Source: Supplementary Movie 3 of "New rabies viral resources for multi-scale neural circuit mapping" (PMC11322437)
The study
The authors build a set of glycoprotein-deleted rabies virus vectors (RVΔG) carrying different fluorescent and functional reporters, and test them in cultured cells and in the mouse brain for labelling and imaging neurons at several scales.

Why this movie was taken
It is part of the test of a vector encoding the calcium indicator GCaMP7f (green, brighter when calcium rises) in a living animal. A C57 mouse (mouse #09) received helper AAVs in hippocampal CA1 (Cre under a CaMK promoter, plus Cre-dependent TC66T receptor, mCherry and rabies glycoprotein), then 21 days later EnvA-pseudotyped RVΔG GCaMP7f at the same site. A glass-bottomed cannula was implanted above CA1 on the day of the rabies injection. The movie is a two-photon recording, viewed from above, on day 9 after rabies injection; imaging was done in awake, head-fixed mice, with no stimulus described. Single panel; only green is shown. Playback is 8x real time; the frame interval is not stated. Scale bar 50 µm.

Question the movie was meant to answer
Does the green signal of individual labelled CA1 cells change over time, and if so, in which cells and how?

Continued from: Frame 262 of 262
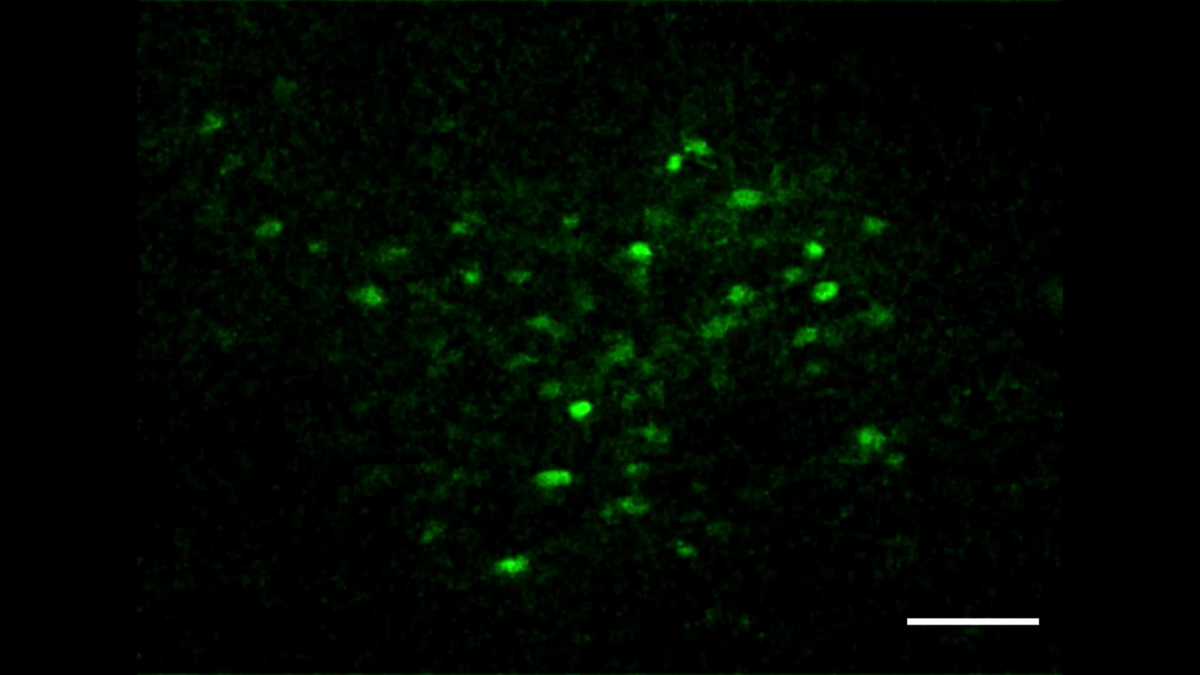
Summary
Rabies-infected CA1 neurons make GCaMP7f, which brightens when spiking lets calcium into the soma and dims as pumps and buffers remove it. The frame interval is not stated, so times are frame numbers. A few dozen somata are labelled from the start. The soma I called steadily bright climbs slowly over about the first 50 frames, then stays high to the end. The elongated soma below it doubles by about frame 20, dips near 110–119, peaks at 160–185, falls to a third of that by about 220 and recovers late. The lowest neuron fires in many bouts: near frames 14, 57, 93–105, 119–127 and 167–187, and again from about 245. A larger right-margin soma, the isolated lower-right soma, a central cell and a companion near the top each show repeated fast rises with slower decays. Many cells also brighten together in single frames, most clearly at 119, 126, 171, 175, 177 and 262. Brain movement is clear at about 97–102, 120–123 and 215–217.

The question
Yes: signal changes over time in individual labelled cells, and in several it has the form of calcium transients. The lowest neuron is the best evidence: its soma triples within a frame at 14 and 57 and decays over many frames while the bright soma near the top barely changes. The companion near the top does the same at 141 and 237 with no displacement of the tissue. Other bright somata, including the top-centre one and a small one at the right margin, stay nearly constant, and many far-left cells change little. Movement limits the reading at the frames listed above and at 257 and 262, but not everywhere: at 177–178 most dim cells rise and fall together while steady somata change no more than usual. Spike counts and cell identity cannot be read.

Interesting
The steadily bright soma rises early and never clearly falls. Abundant sensor could raise its baseline but cannot alone explain the rise. Sustained firing or infection-related calcium overload could, as could a local focus change; other bright somata stay level meanwhile. Its centre is at the display limit, so small falls may be hidden. First-generation G-deleted rabies vectors kill most infected neurons within about two weeks [PMC10849964], so stress is plausible at day nine. Imaging it beside a calcium-insensitive marker for longer, with targeted recording of spikes, would separate these.

The larger right-margin soma often has a dim centre. This suggests sensor still excluded from the nucleus; nuclear filling goes with damage in cultured neurons [PMC5904127]. Confidence is moderate, since focus and display limits alter the ring. Depth stacks with a nuclear label, repeated over days, would test it.

The shared rises exceed what independent timing of the same cells would give, so common excitatory input, perhaps between virus-connected cells, is likely for some. Synchronous CA1 ensembles are known from other work [PMC12517686]. Several rises (96, 119, 171, 214) come one frame before signs of movement, so a change of behaviour or arousal may drive both, or a depth shift may begin first. Faster imaging at several depths, with a stable reference channel and recordings of locomotion and field potentials, could test it; mCherry would help identify starter cells.

